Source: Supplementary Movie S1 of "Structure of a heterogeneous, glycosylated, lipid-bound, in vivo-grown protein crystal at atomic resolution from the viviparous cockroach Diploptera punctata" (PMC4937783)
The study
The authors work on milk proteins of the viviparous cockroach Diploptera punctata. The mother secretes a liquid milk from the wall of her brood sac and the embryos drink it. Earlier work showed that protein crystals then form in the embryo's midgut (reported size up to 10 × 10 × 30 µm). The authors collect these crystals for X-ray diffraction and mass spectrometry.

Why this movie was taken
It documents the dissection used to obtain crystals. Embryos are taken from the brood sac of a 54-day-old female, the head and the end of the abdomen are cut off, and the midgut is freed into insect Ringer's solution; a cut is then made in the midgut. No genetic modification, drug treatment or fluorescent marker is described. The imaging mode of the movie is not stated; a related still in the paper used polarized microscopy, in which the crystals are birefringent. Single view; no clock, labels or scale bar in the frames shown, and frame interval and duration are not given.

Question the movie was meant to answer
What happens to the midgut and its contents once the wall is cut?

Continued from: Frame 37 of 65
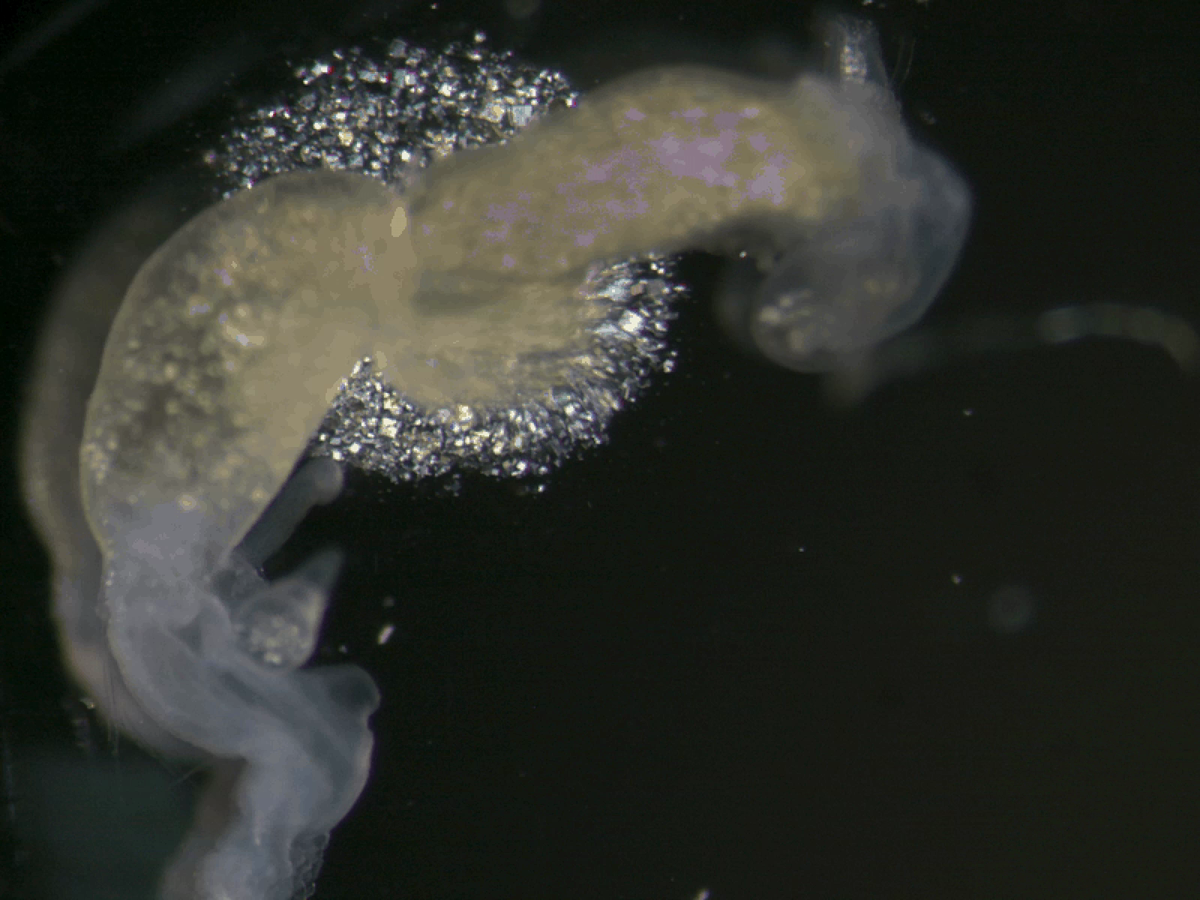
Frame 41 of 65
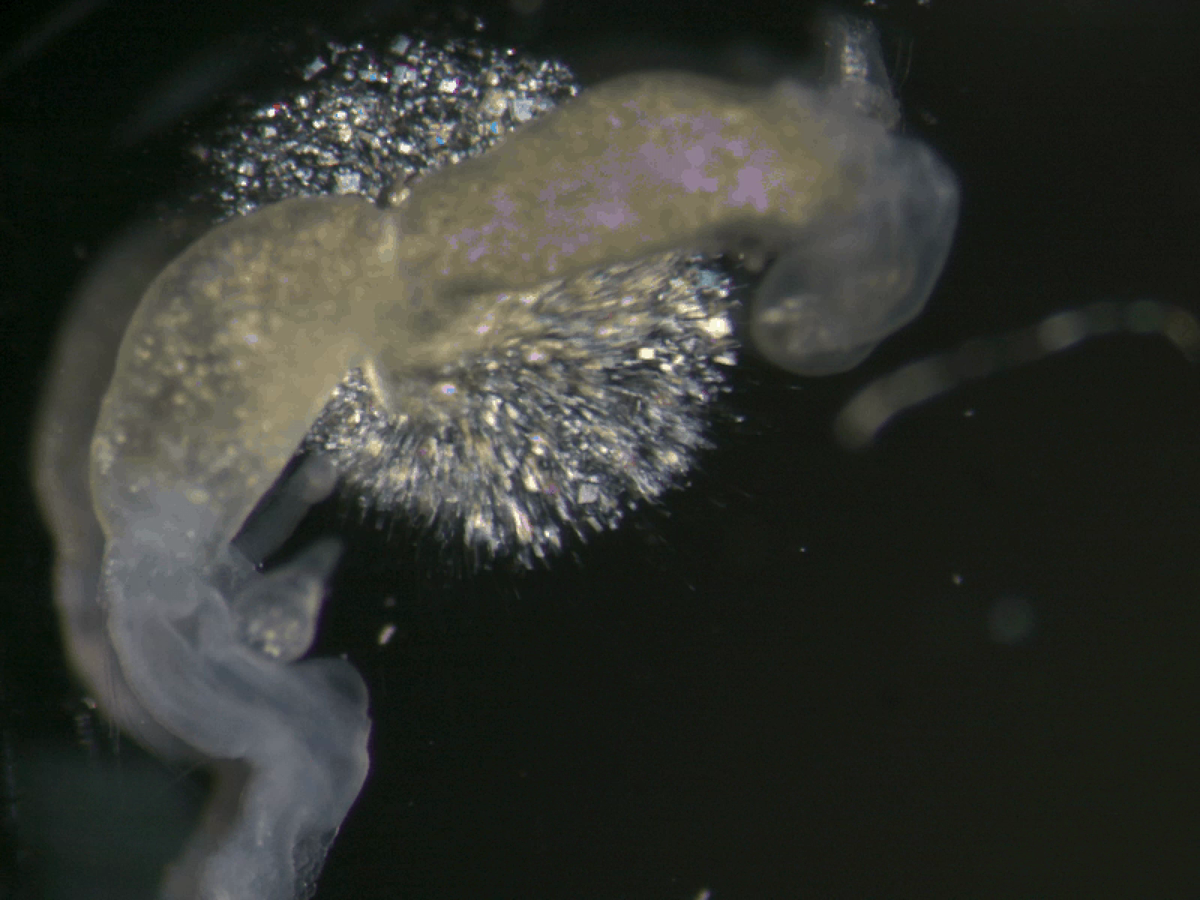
The midgut's packed slurry is coming apart into individual crystals, which race outward in a fan. The broad tongue loosens first along the side facing open fluid, then across most of its length, leaving a narrow dense stream beside the narrower limb. Motion-blurred crystals radiate from the cut while the front keeps advancing, so they are being carried by flow. Residual pressure probably feeds this flow. The dense slurry may also slump and spread over the dish floor, since no instrument is visible at the cut.

The outer part of the older cloud soon streaks too, whereas blocks sheltered in the corner by the wider limb stay still longer. This qualifies my view that those crystals had settled: many can still be swept along or buried by new outflow.

A thin pale edge emerging at the cut is probably the wall's lip. The wider limb, whose width hardly changed during the slow release, is now about an eighth narrower, its shoulder sinks and the crease deepens. This fits the first real deflation, although a roll of the limb would also narrow it in view. Both limbs still hold much of the store.

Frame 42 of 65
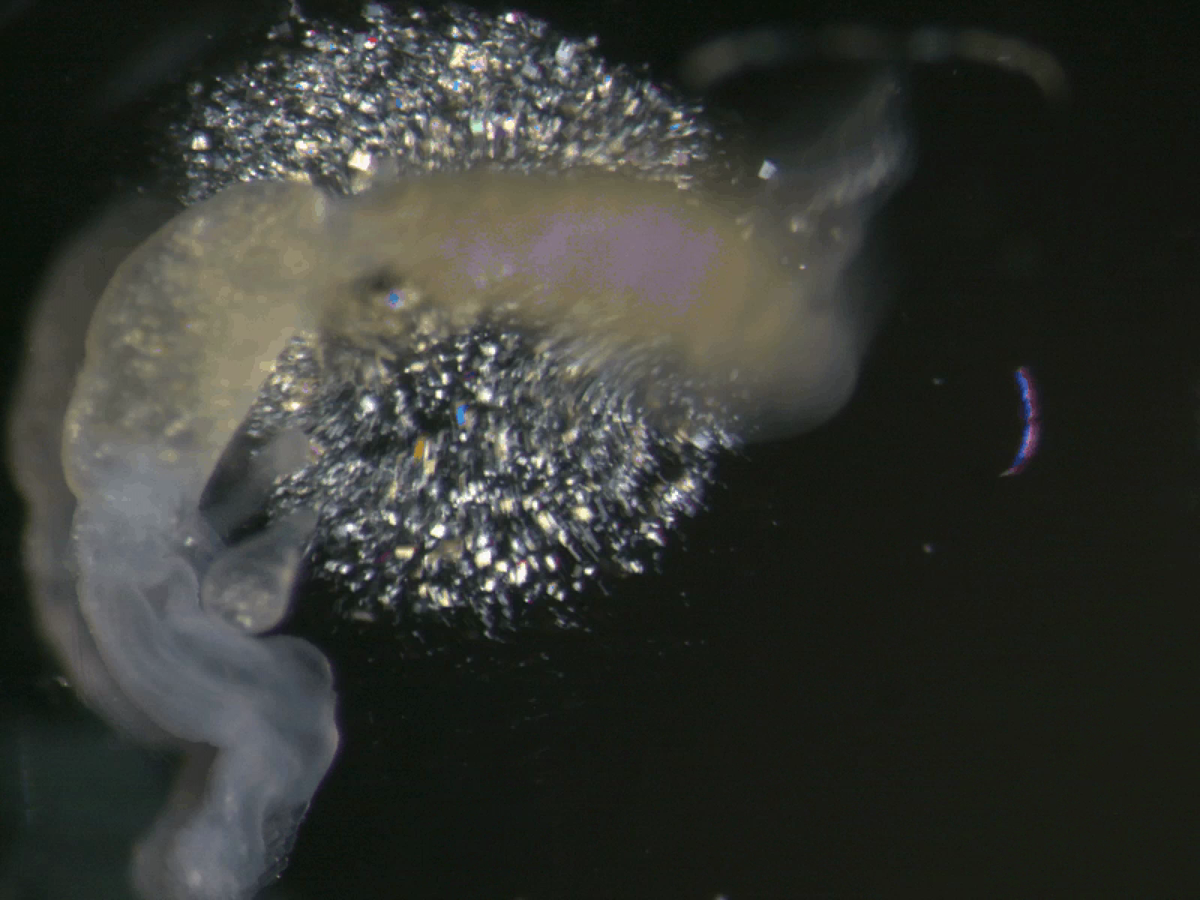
The midgut has lost much more of its store: the packed stream from the cut has largely separated into individual blocks, and the wider limb is visibly slimmer. The change is too sudden to time. The outer cloud had been almost still, yet few of its crystals can be recognised after this single step, and the narrower limb, end tissue and loose strand have all jumped. The recording probably skips time here, or the gut was handled or the fluid stirred; the blurred limb shows that it is still moving.

In the fan, dark gaps open where slurry had been continuous, and a dark hollow lies in the plug at the cut. Streaks still point away from the gut, so outflow continues, but the jump hides whether the burst is slowing.

The outer cloud is much wider, with crystals streaked away from the gut wall. This favours flow beneath the gut, although the narrower limb has swung inward and uncovered some of the area.

The crystals stay sharp-edged, with no visible dissolution, and a few show vivid hues consistent with birefringence. The wider limb's lasting contents look thinner, which fits partial emptying, though a roll could add to it; the narrower limb is too defocused to judge.

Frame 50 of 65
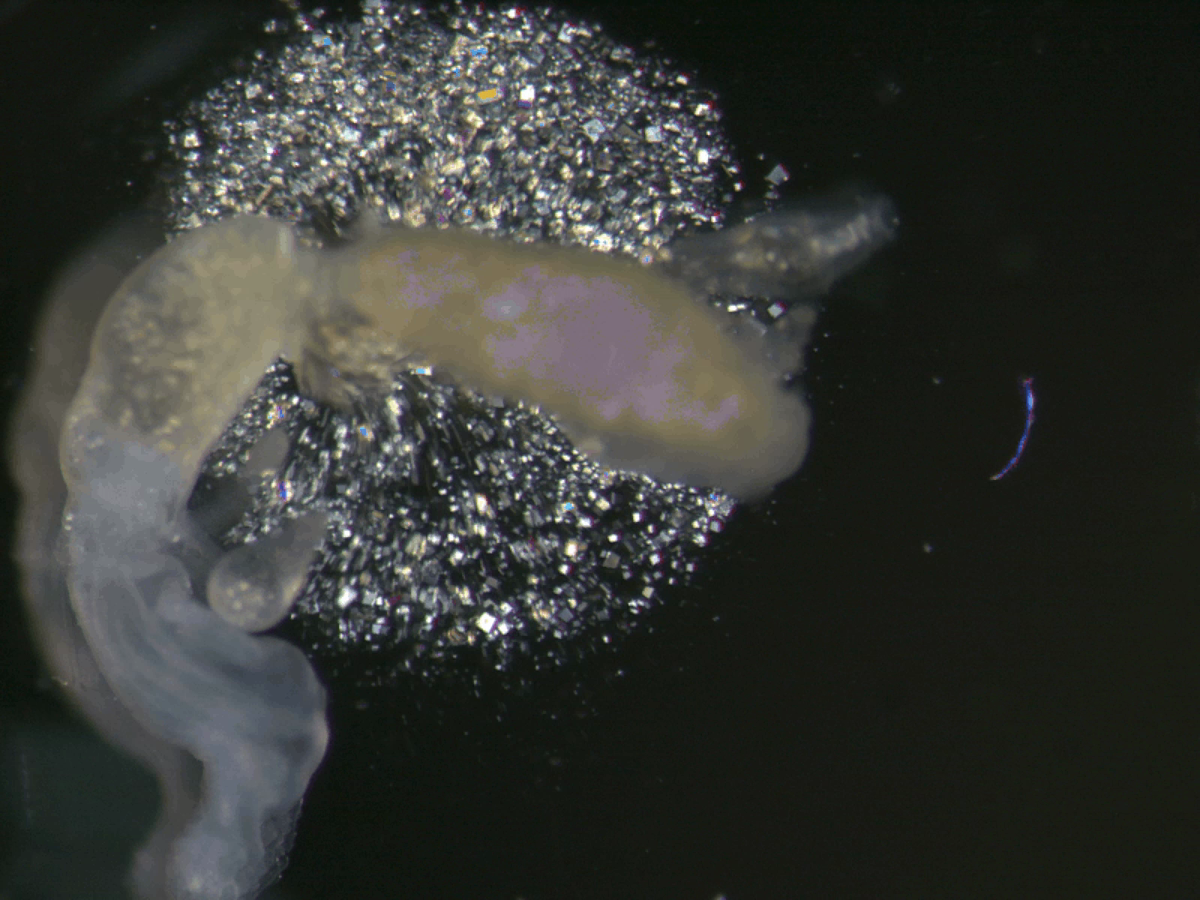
The midgut's burst is subsiding into slower, sustained outflow, and its crystals are spreading faster than the cut replaces them. The inner fan advances only modestly while dark gaps widen within it. Single crystals can be followed creeping outward, and short streaks still radiate from the cut, where streaked contents continue to emerge. Since no instrument is visible at the gut, residual pressure, wall tension or slow relaxation of the squeezed contents probably sustains the flow.

The outer cloud also widens a little, and together the two clouds now form one rounded patch crossed by the gut. This favours a single source spreading beneath it over a second hidden opening, without excluding one.

The notch at the bend deepens and the wider limb's shoulder sinks further, which fits local deflation or contraction near the cut, though the limbs also shift. The narrower limb, back in better focus, is still plump and opaque, so it probably retains much of its store. Freed crystals keep sharp rectangular or diamond-like outlines, with no visible dissolution.

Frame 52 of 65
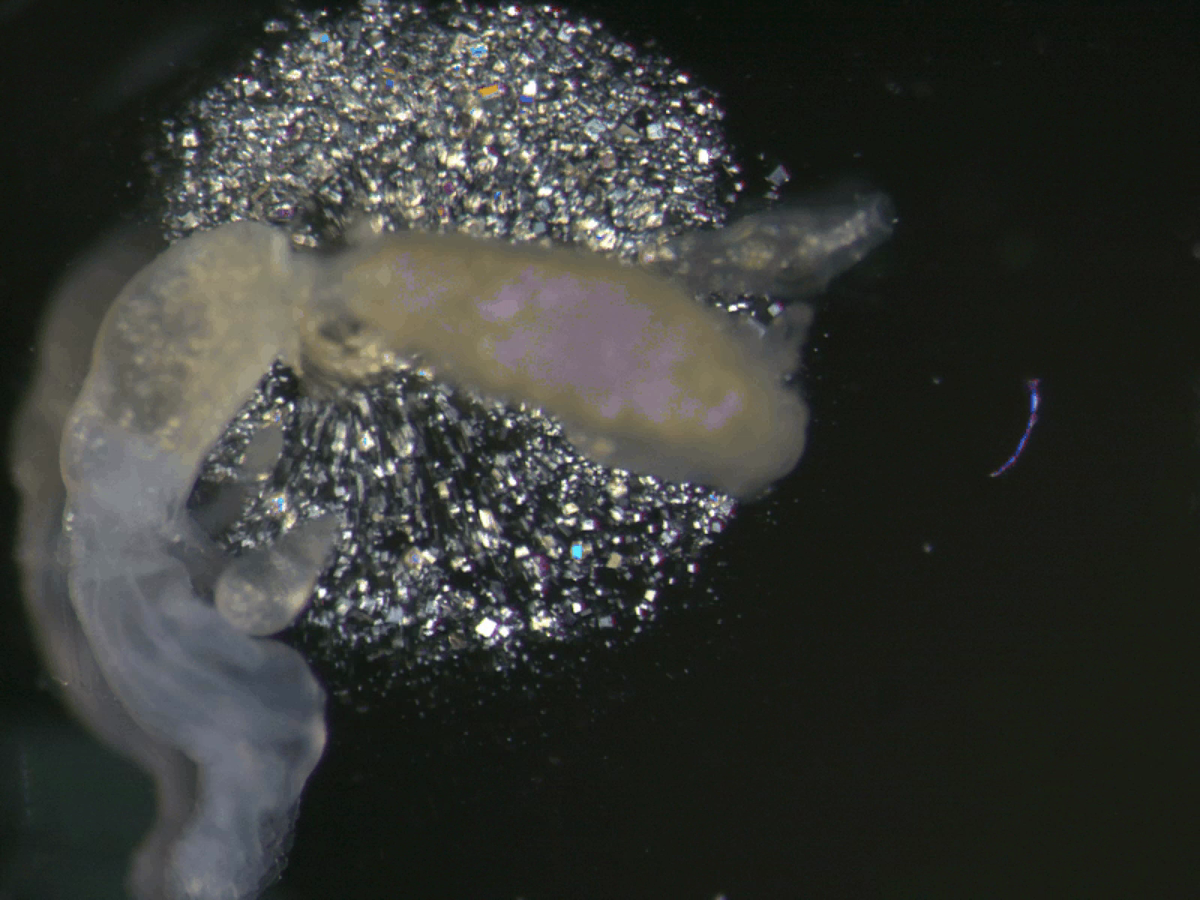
The midgut is still feeding the fan, but its packed plug at the cut is not solid. The dark hollow there, present since the burst and blurred a moment ago, shows again with curved streaks around it. Slurry probably streams past that spot without filling it steadily. A fold in the wall could also look like this, and focus explains part of its coming and going.

The crystals slow as they travel. They form long radial streaks just outside the cut, while a large block near the margin barely moves and a birefringent crystal in mid-fan creeps outward. A stream spreading from a small source would lose speed this way, and drag on the dish floor probably adds to it. Only fine grains lie beyond the edge, perhaps because small crystals stay suspended longer.

The wider limb is now about a third narrower than before the burst, and it looks more mottled, with a darker central patch. Together these fit partial emptying through the cut, though a roll of the limb could add to the narrowing. The narrower limb remains plump. The freed crystals keep their sharp faces.

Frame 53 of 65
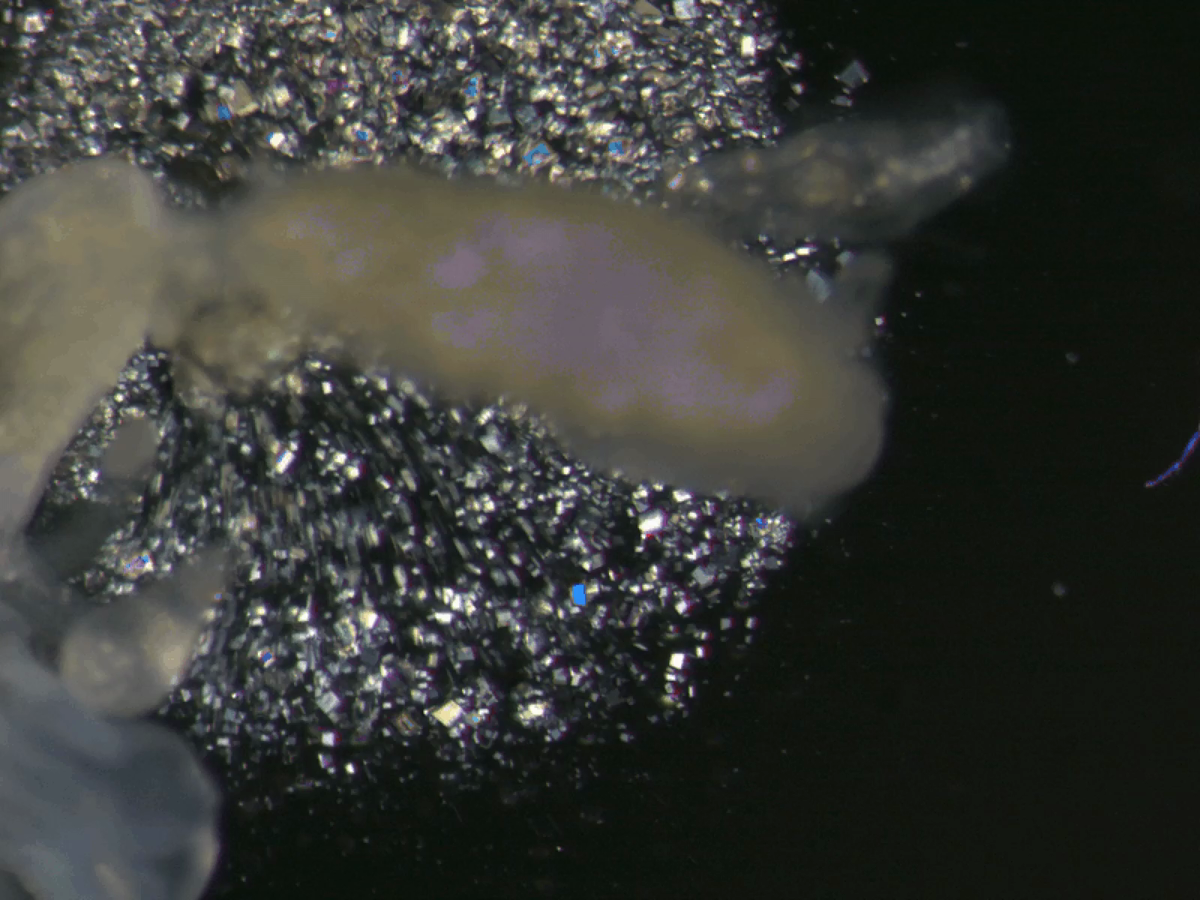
The midgut's outflow continues with little net change; the apparent jump in the size of gut and crystals comes from higher magnification. Relative to the gut and the loose strand, both cloud margins are almost where they were, and a large diamond-shaped block near the edge has crept outward only slightly.

Crystals just outside the cut and into mid-fan still streak radially, bending along the narrower limb, so the gut is probably still being drained by residual pressure or wall tension. A sharp block sits among these streaks and others stay crisp in the corner beside the wider limb. Flow is therefore uneven: some crystals have probably settled or lie sheltered while neighbours slide past.

Focus now favours the crystals over the gut, so the hollow in the plug is only a faint dark arc, and the mottling of the wider limb has blurred away. Neither can be followed here, and the limb is partly out of view, so further emptying cannot be judged. The crystals keep sharp faces, with no visible dissolution.

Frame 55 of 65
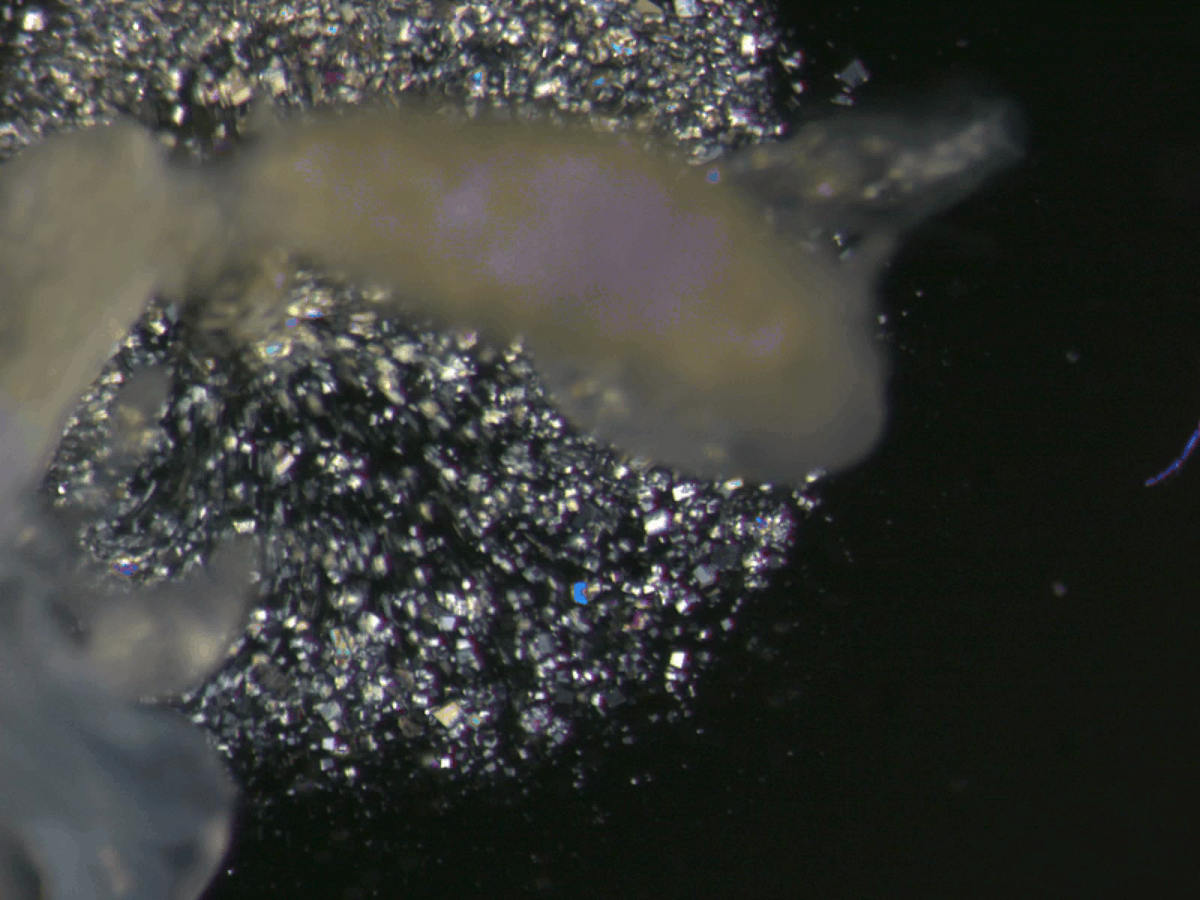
The midgut delivers a fresh pulse of crystals as its narrower limb abruptly swings away from the inner fan. Little changes at first; then the limb shifts over the edge of the outer cloud, and a dense, streaked patch of crystals appears at the cut. Because the loose strand and many crystals hold their places, the gut itself moved. Muscle contraction, recoil or handling out of view could all do this. The movement may have squeezed or widened the cut, although it also uncovered crystals previously hidden beneath the limb.

One elongated block near the cut and several in the outer fan barely move while streaks pass around them, strengthening the view that mobile crystals slide past settled ones. Some streaks now curve toward the wider limb and end tissue, probably following fluid stirred by the moving gut. The dark arc in the plug has largely gone, so local emptying there now looks less secure. A broader pale margin at the limb's far end could reflect rolling or fewer contents; the limb remains plump.

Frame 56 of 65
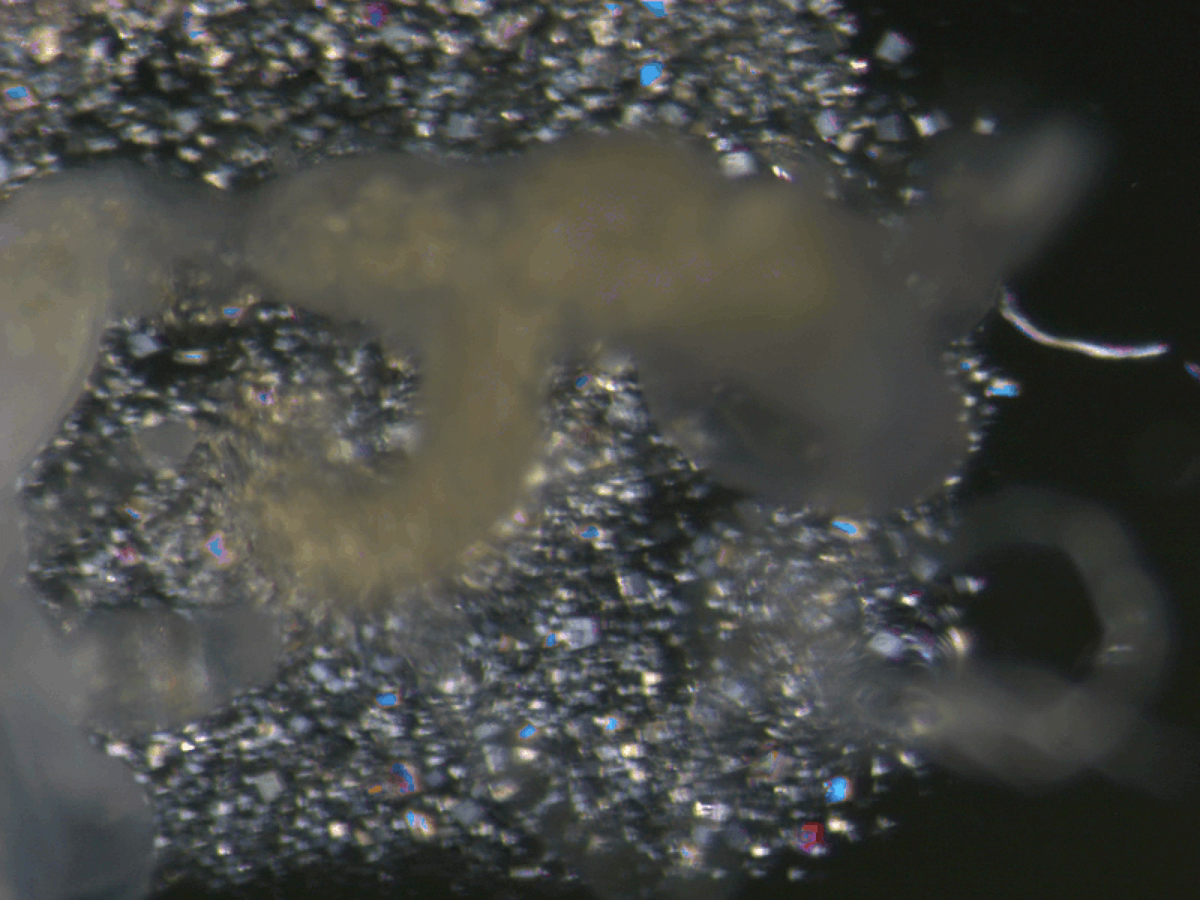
The midgut now has a thick cord of packed contents coming out partway along the narrower limb, so its wall has probably opened at a second site. The cord has the same dense, grainy look as the lumen. It curls back toward the first cut and frays at its end, as expected for crystals packed in viscous residual milk and loosening in the Ringer's. A loop of gut tissue is less likely, but defocus hides the wall at its base.

The whole scene differs from the previous frame, including the view, the crystal pattern and the debris. Time has probably been skipped or the gut handled out of sight, so neither the opening nor the start of this extrusion is shown. A deliberate second cut is as plausible as a tear or a squeeze.

The far end of the limb has turned pale and translucent while the rest remains opaque, which fits local emptying toward the new opening. A blurred, translucent loop overlies the edge of the fan. It may be a loose strand of tissue or a fibre rather than an instrument, and the arcs around it look like distortion of crystals seen through or beside it. Crystals across the field, and the gut itself, are smeared in one direction by image blur, so this frame says little about how fast the freed crystals are moving.

